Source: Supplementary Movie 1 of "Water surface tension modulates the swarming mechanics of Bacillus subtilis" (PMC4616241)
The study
The authors grow B. subtilis colonies on soft agar and examine how they expand, comparing the wild-type strain F29-3 with the faster-swarming strain 3610 and with mutants lacking flagella or the biosurfactant surfactin. They ask what physical and chemical conditions in the colony affect swarming.

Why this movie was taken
It is part of the basic description of F29-3 colonies. Wild-type F29-3 was inoculated as 1 µl of overnight culture on a plate with 8.5 ml of LB medium containing 0.4% agar, and grown at 37°C for 3 h. The colony was then recorded through a stereomicroscope (Olympus SZX10) at 25× with a CCD camera. There is one panel, showing the pale, round colony on a dark background. The caption mentions no fluorescent marker, and colour should not be read as a reporter. No clock, scale bar or labels are visible in the frames supplied; frame interval and playback speed are not stated. About half of the file's 606 frames are repeats.

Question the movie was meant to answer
Is there movement within the colony at this age, and if so, where and in what directions?

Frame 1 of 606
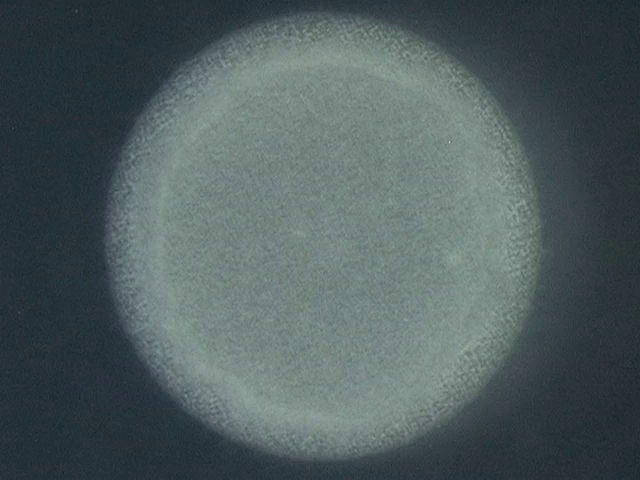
The system is a young colony of Bacillus subtilis F29-3, a population of rod-shaped cells growing in a thin film of fluid on soft agar. Each cell can build rotating flagella, but flagella push only where there is enough liquid. From other work, a swarming colony draws water out of the agar and secretes surfactin, a lipopeptide that lowers surface tension so the film can spread. Crowded cells then move in rafts and whirls, usually after a lag spent growing and adding flagella. The movie asks whether cells or fluid already move inside the colony at 3 h, and where.

At this moment the colony is compact, with a smooth, round edge and no tendrils, so it has not broken into visible outward swarming. Contrast comes from light scattered by cells, and single cells are not resolved. The colony is already zoned: a coarsely grainy rim surrounds a smoother, brighter ring, which encloses a more even interior. The rim's graininess probably reflects patches of cells with differing density or orientation in a thin layer. The ring may mark thicker growth or cells left at the original drop's edge. One still frame cannot show motion; shifting rim grain would support active swimming, while fixed grain would suggest packed, stationary cells.

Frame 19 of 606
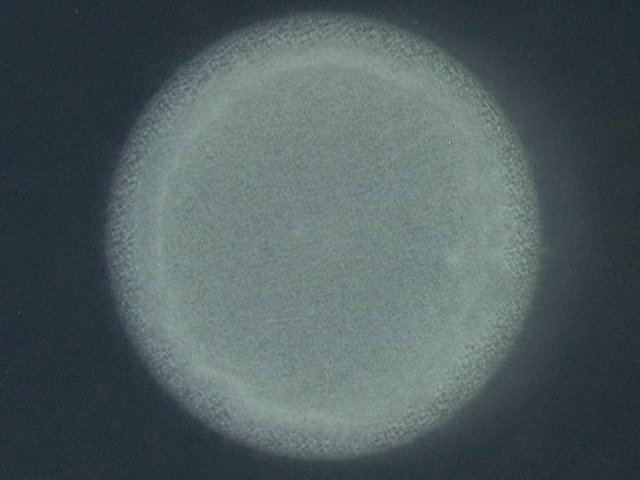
The cells in the rim are probably already swimming within their fluid layer, but the colony is not yet expanding. The rim's light and dark patches have all been replaced since the first frame, yet neighbouring frames still share part of the pattern, as moving structures would and random image noise would not. Flagella-driven groups that keep changing density or orientation would scatter light this way, whereas packed, stationary cells should hold a fixed pattern. Passive stirring of the fluid is also possible. I see no shared direction.

The interior is probably moving too, more subtly. Its fine texture changes about 1.7 times as strongly as the texture of the inner ring, although the ring scatters more light, so noise alone should not favour the interior. The ring itself is nearly quiet: its cells may be packed and still, or so deep that their movements average out. The outer edge and the ring stay in place. Surface tension at the film's edge may be holding the cells in.

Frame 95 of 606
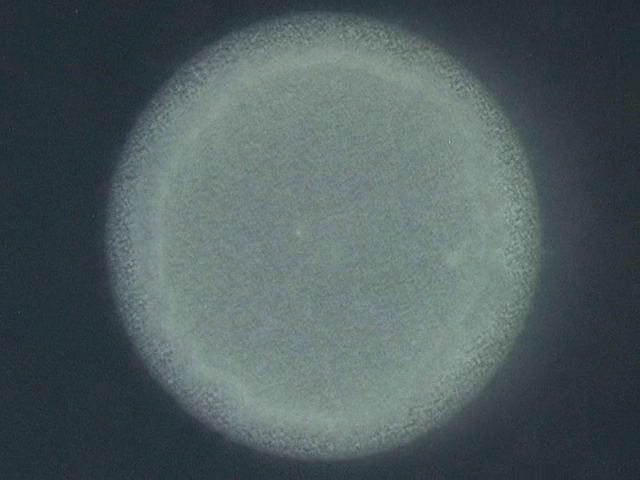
The colony is in a steady state: cells in the rim probably keep swimming locally while the population gains no ground. The rim's grain stays equally coarse and no stream runs outward or around the edge, yet the patches of the previous note are all gone. A pattern that keeps renewing without drifting fits flagella-driven cell groups that form and break up better than a one-way fluid current.

The edge and the inner ring hold their positions, so this activity is not yet spreading the film. Surface tension, too little surfactin or too little fluid could each be restraining it, and this movie cannot separate them.

The interior's fine texture also keeps renewing. The central speck fades and brightens in place, by no more than the interior around it. It is therefore probably a fixed point overlaid by the interior's changing pattern, and its stillness says nothing against cells moving past it.

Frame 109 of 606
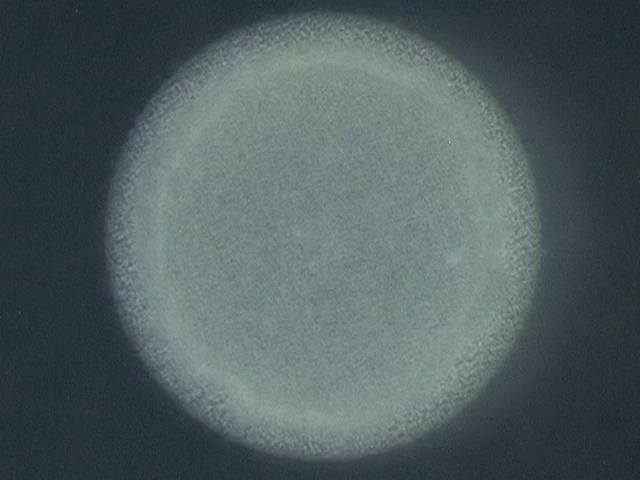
The colony is still confined, with no visible expansion, and the rim cells are probably still swimming locally. The rim's patches have again been replaced while its width, the inner ring and the smooth edge hold their places. Cell groups that constantly turn or collide would have this effect, because their pushes cancel and leave little net force against the film's edge. I find no shared direction, although cells could circulate locally without my seeing it.

The rim grain is no more streaked than before, so there is no sign of cells aligning into longer rafts.

The central speck is dimmer now, but specks on the cell-free agar are not, so a general loss of image detail does not explain it. The change is as large as the brightness changes elsewhere in the interior, and probably comes from the same shifting cells or fluid, with some image noise. The interior's texture remains more changeable than the brighter ring's, which supports movement there without giving it a direction.

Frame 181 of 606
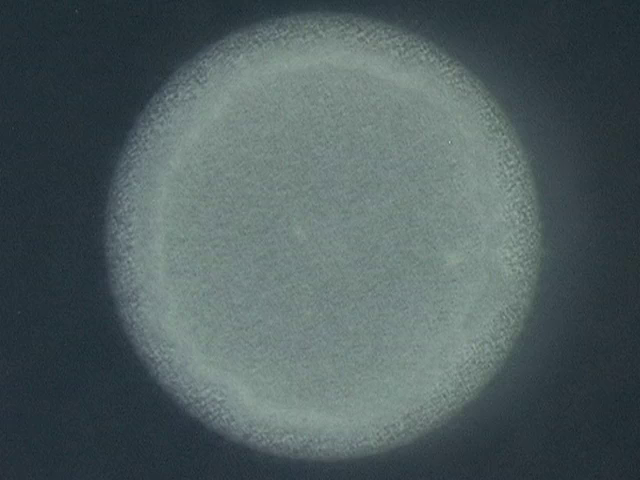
The colony stays confined, and cells in the rim are probably still swimming locally. The rim's patches differ from those of the last note, while its outer edge does not advance and no patch can be followed outward or around the colony.

The inner ring adds one clue. It has an uneven stretch, where it bends inward and the grainy rim is wider, and this bend keeps its shape and place while the grain beside it changes. The ring is therefore not being carried around the colony. Its own texture barely changes, less than that of either the rim or the interior. It is probably a thicker or denser band, perhaps left by the inoculum drop. Its cells may be settled, or its depth may average out their movement; exchange of cells across it would not show here.

Inside the ring the fine texture keeps renewing, which points to movement there as well, with no directed flow.

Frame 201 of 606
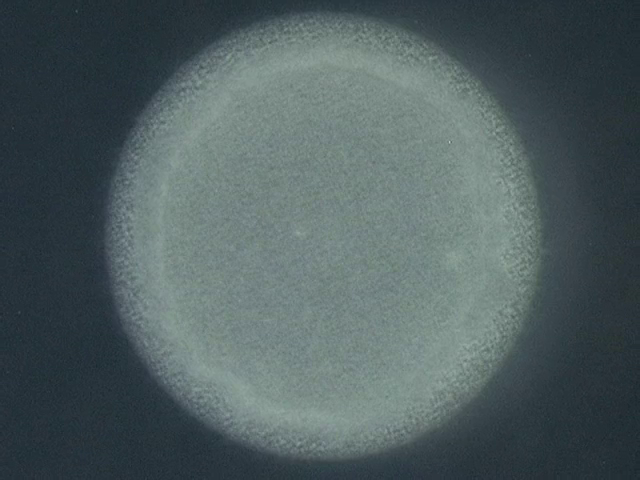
The colony is unchanged at the scale of the whole population: its edge holds, and the rim cells are probably still swimming in a confined fluid layer. The rim's coarse patches have all been replaced since the last note, while the inner ring, its inward bend and the pale spot just inside the ring stay in place. Turnover in the rim alongside fixed landmarks fits motile cells regrouping beside a quiet band better than the whole colony sliding or rotating.

Neighbouring frames in this stretch still share part of the rim pattern, but within about ten frames almost nothing of it is left. Patches therefore change faster than they can be followed far. The fixed edge rules out visible expansion, but cells could still circulate within the rim, or move outward and back, without my seeing it.

The interior's fine texture renews on a similar schedule, so its cells or fluid are probably moving as well.

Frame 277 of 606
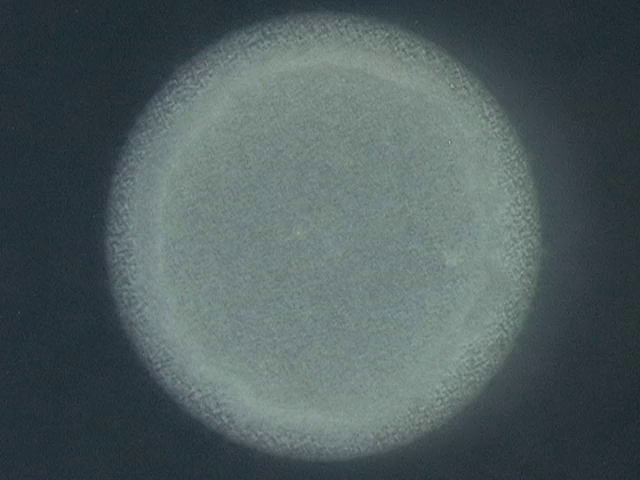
The colony did not visibly change at the population scale: it remains confined, and its rim cells are probably still regrouping within a thin fluid layer. The rim's patches keep being replaced around the whole circumference, yet they stay about the same size and no part of the edge bulges outward. Motility, if that is the cause, is therefore spread around the colony rather than focused at a future breakout point, although the active band is several times wider in some stretches than in others. Cells show no sign of building larger rafts or a shared stream.

The inner ring, its bend and the pale spot inside it hold their places. A stable ring does not prove that the same cells stay in it, because a thicker or denser zone can keep its profile while cells pass through.

The interior's texture still renews more strongly than the ring's, without direction, so movement there remains probable.

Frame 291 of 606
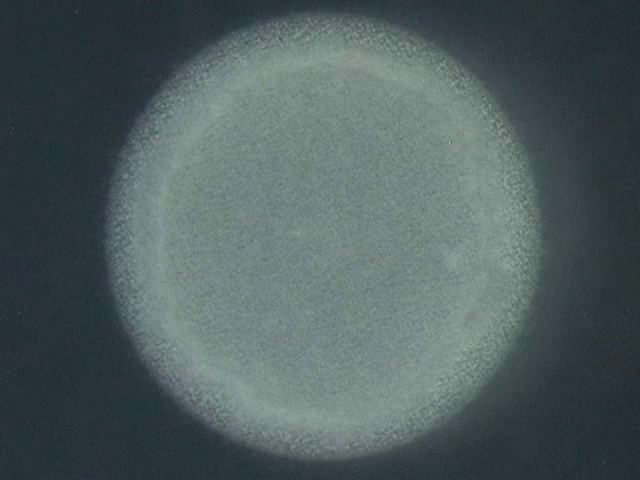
The colony holds steady, with rim cells probably still swimming and regrouping inside a film that does not spread. The rim's patches have been replaced over this short step, while the edge, the ring's bend and the pale spot inside the ring stay fixed. Those landmarks belong to the colony, so they make whole-colony sliding or stage drift an unlikely cause of the turnover. The patches could be short-lived cell groups, or longer-lived rafts that swim farther than their own width; the sampling here cannot tell.

The turnover stops rather abruptly at the ring, falling away over about two patch widths along a scalloped line, and starts again, more weakly, in the interior beyond. The quiet band between them is also the brightest part of the colony. Its layer is therefore probably the thickest or densest, so its cells may be packed and still, or their movement may be averaged out. No directed stream appears in the rim or the interior.

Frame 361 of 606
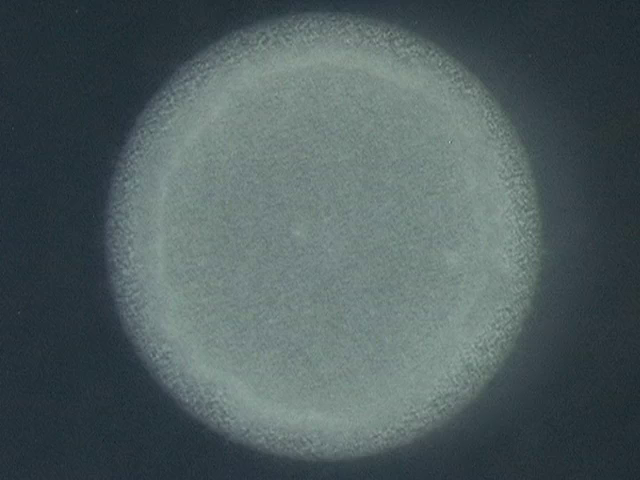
The colony did not visibly change at the population scale: the edge, the inner ring with its bend and the pale spot inside it all hold their places. Cells in the rim probably keep swimming in their confined film, since the rim's patches are again replaced all around the colony without becoming coarser, sparser or less contrasted. Continuous flagellar work would sustain such turnover, whereas a one-off disturbance of the fluid should die away. Evaporation or a surfactin gradient could also drive fluid continuously, and the unknown playback speed leaves open how long this has lasted.

The interior's fine texture also keeps renewing at an undiminished level, still more strongly than the brighter ring beside it. This fits weaker or partly hidden movement of cells or fluid there. I can give it no direction.

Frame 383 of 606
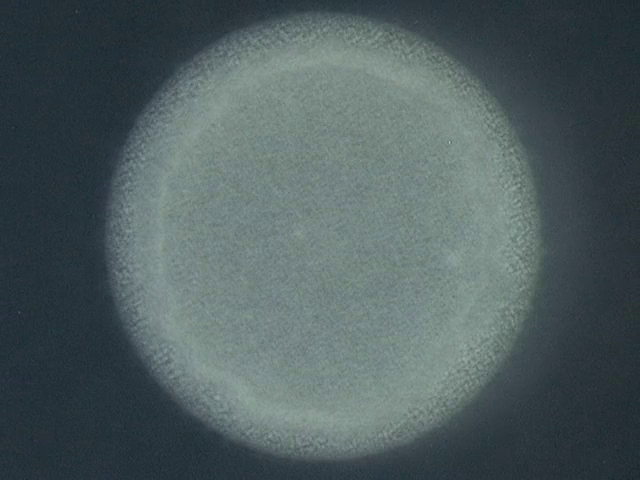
The colony did not visibly change at the population scale: its rim cells probably keep swimming and regrouping in a film that does not spread. The rim's patches are again replaced while the edge, the ring's inward bend and the pale spot inside it stay fixed.

The colony also shows no lasting widening or brightening, even though its rim pattern has been replaced many times over by now. Growth and division alone would not erase and redraw the pattern repeatedly while leaving the colony's area and brightness as they were, which leaves motility or fluid motion. A steady fluid current would tend to carry patches along a shared path, and I see none.

The interior's finer pattern renews as well, again with no direction, so the same two explanations apply there.

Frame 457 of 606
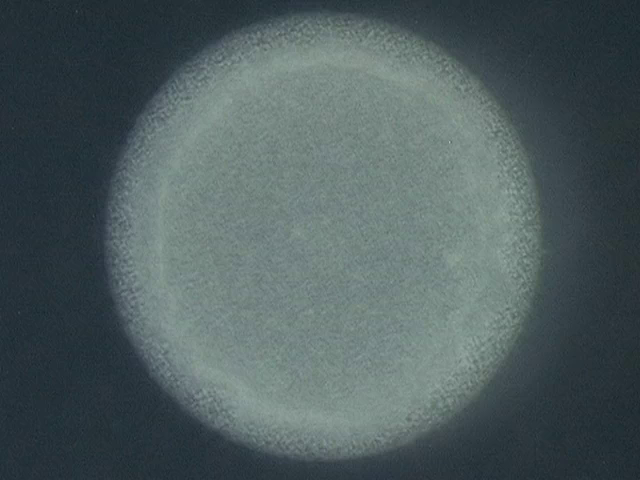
The colony did not visibly change at the population scale. Rim cells probably keep regrouping in their confined film, because the grain is replaced between moments while the edge, the ring's inward bend and the pale spot inside it stay put.

The size of the patches hints at what is moving. Each spans roughly a hundredth of the colony's width, and a 1 µl drop typically spreads to a few millimetres, so a patch is probably tens of micrometres across. That is several times the length of a B. subtilis cell, so the patches more likely reflect collective differences in density or orientation than single swimmers, although compression can merge fine detail.

The interior's changing texture is finer and weaker than the rim's. Its groups may be smaller, or a deeper layer may average out larger ones. It shows no consistent direction.

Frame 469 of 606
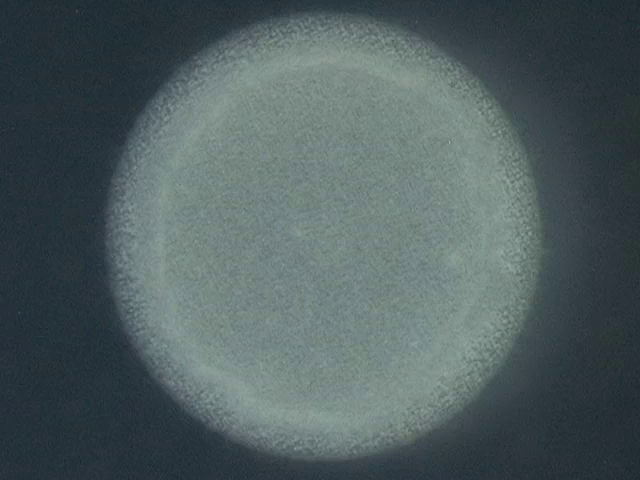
The colony did not visibly change at the population scale. Rim cells probably keep swimming and regrouping in a film that does not spread: the rim's patches have been replaced since the last note, while the edge, the ring's inward bend and the central speck stay put.

The renewing grain reaches almost to the colony's outer boundary, with no visible quiet band separating it from the bare agar. If the turnover is swimming, cells near the edge are probably motile too, and a pinned fluid edge could be what confines them. A shell of immobile cells thinner than one patch would not show at this magnification, so it remains possible. In other work, B. subtilis mutants that lack exported surfactin fail to swarm until surfactin is supplied (PMC12096827), so motility alone need not move the boundary.

Across the interior, fine texture again changes more than in the brighter ring, which supports movement there without showing where it goes.

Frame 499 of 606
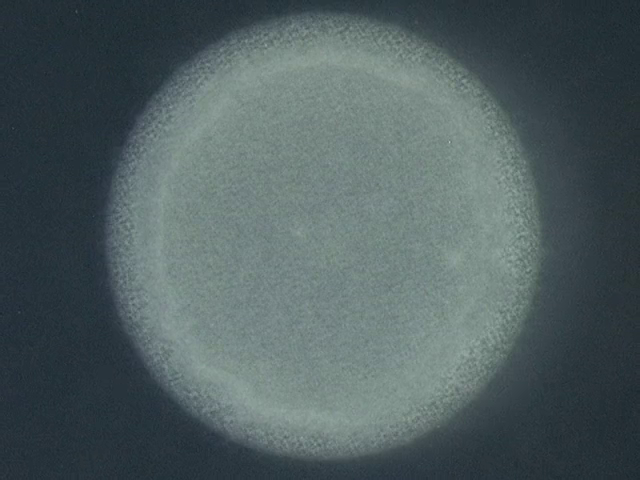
The colony did not visibly change at the population scale. Its rim cells are probably still swimming and regrouping in a confined film, as the rim's patches have again been replaced while the edge, the inner ring and the central speck stay in place.

The inner ring gives a useful control. Its cells scatter more light than those in either the rim or the interior, so noise and compression should affect it at least as much. Yet its texture changes least: the interior's changes about 1.7 times as strongly and the rim's more than three times. The turnover on both sides of the ring therefore probably includes real movement of cells or fluid, strong in the rim and weaker in the interior, with no shared direction visible in either.

The ring's own stillness has two readings. Its cells may be packed and immobile, or its layer may be deep enough to blur their movement.

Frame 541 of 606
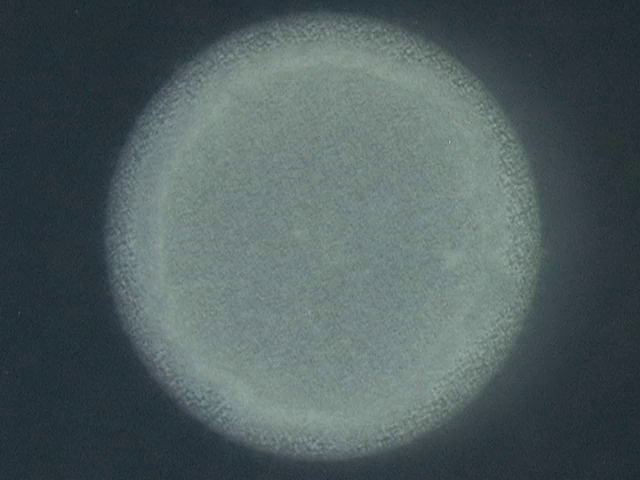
The colony did not visibly change at the population scale. Cells in its rim are probably still swimming and regrouping in a film that does not spread: the grain is again replaced all around the rim, with no followable direction, while the edge, the inner ring and its inward bend hold their places.

The fixed features of the colony argue that the turnover is more than an image effect. The pale spot inside the ring keeps its place and brightness, and the ring's weak texture changes little, although both pass through the same camera and compression. Fixed clumps of cells in the rim should likewise have stayed recognizable, so the turnover favours movement of cells or fluid.

The central speck is faint now, but its position is unchanged. The interior's texture around it keeps renewing as strongly as before, which again suggests movement there without a shared direction.

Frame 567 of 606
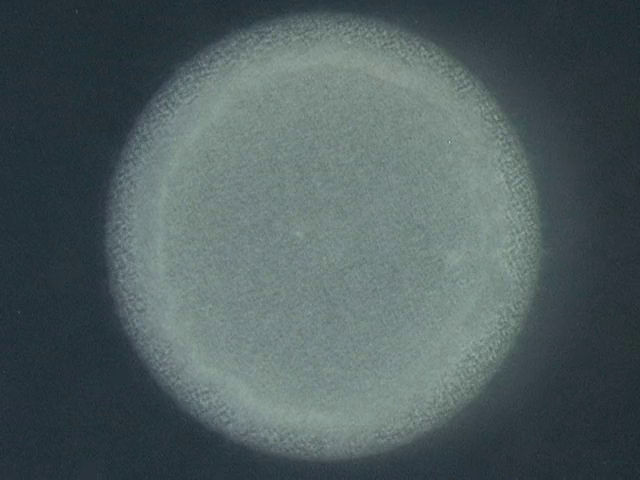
The colony did not visibly change at the population scale. Cells in its rim are probably still swimming and regrouping in a film that does not spread: patches have been replaced since the last note, without a shared direction, while the edge and the ring's inward bend stay fixed.

Beside that bend, the coarse, renewing grain reaches farther inward from the edge, about 7 to 8% of the colony's diameter against 4 to 5% just next to it, and it keeps doing so as individual patches change. Its inner limit therefore seems to follow the local shape of the ring rather than a set distance from the colony edge. Layer thickness or cell density probably controls where cell groups can be seen, and may also control how freely they swim; one change in the layer could set both the ring and the limit.

Inside the ring, the interior's finer texture keeps renewing, with no direction I can resolve.

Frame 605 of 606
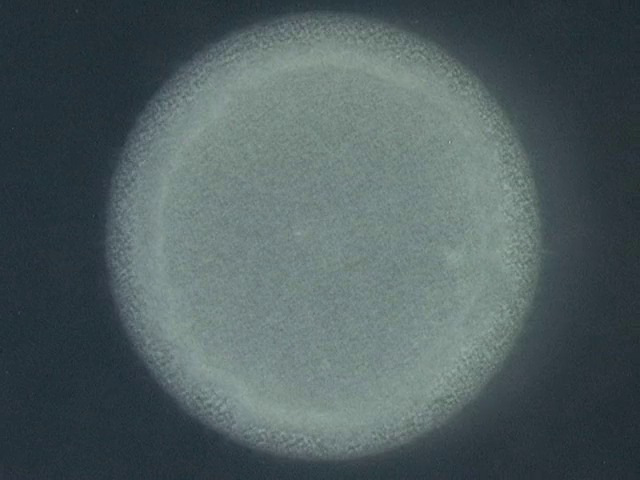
The colony did not visibly change at the population scale and ends the movie still confined. Cells in its rim are probably still swimming and regrouping, since patches have again been replaced, while the edge, the ring's bend and the pale spot inside it stay fixed.

For the movie's question, the best-supported movement is in the rim, all around the colony, with no shared direction: patches show no net outward, inward or circling drift that I can detect. Weaker movement is also probable across the interior, where the fine texture keeps changing more than in the brighter, nearly quiet ring that separates the two zones. Motility, if that is the cause, has not been enough to spread the film by this age. Comparing a mutant without flagella would test this: its rim and interior patterns should freeze if swimming drives the turnover, but keep renewing if fluid flow does.

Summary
A *B. subtilis* colony on soft agar is a dense population in a shallow fluid layer. From other work, rotating flagella move cells where there is enough liquid, and surfactin lowers surface tension so the layer can spread. Swarming therefore needs motility plus a fluid edge able to advance. In strain 3610, flagellar and surfactin genes are regulated during a lag before expansion (PMC10686836).

From frame 1 to frame 605, this 3 h colony stays round and confined: its radius changes by less than 0.1%, and its inner ring, the bend in the ring and the pale spot inside it hold their places. Around these fixed features the colony has three zones. The rim's coarse patches are replaced continually, with almost nothing of a pattern left after about ten frames. The ring, the brightest zone, is nearly quiet. Inside it, the interior's finer texture also renews, at about half the rim's strength but 1.7 times the ring's. Rim cells are probably swimming in groups that form and break up, and interior cells are probably moving too, although moving fluid could contribute in both. None of this strengthens or fades. Real elapsed time is unknown, so I cannot give speeds or say how long this state lasts.

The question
Movement is present, most clearly in the rim around the whole circumference, and probably also across the interior. Neighbouring frames share part of the pattern in both zones, whereas noise on the bare agar is unrelated from one frame to the next. Noise should also be no weaker in the brighter ring, yet the ring changes least. The fixed edge, ring and pale spot argue against stage drift or rotation of the whole colony. In the authors' 12 h colony, whose caption reports aggregates moving in all directions near the edge and nonmotile bacteria inside, the same contrast separates the two zones.

Rim patches show no net outward, inward or circling drift. This fits movement in all directions, but patches change too fast to be followed far, so individual paths are not resolved. The interior shows no sustained flow. The ring's cells may be still, or their movement may be hidden by a thick layer.

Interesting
First, activity precedes expansion. Motility may be established while the film's edge stays pinned by surface tension, or while too little surfactin or water is present. I am fairly sure of the activity, but unsure of the restraint. Adding surfactin or water at the edge, and comparing paralysed-flagella and surfactin mutants, would separate these causes.

Second, the rim patches are probably tens of micrometres across, larger than single cells, and may be collective groups differing in density or orientation. My confidence is low to moderate, because there is no scale bar and compression can merge detail. Fast, uncompressed imaging of sparsely labelled cells would show group size, lifetime and direction.

Third, a quiet ring separates two active zones, and the rim's activity stops at it along a sharp, scalloped line that follows the bend. The ring may be a thicker zone left by the drying inoculum drop, holding packed, nonmotile cells, or a deep layer in which movement averages out. The pattern is clear; its origin is a guess. Profilometry from inoculation onward, with photoconverted cells tracked across the ring, would test both.

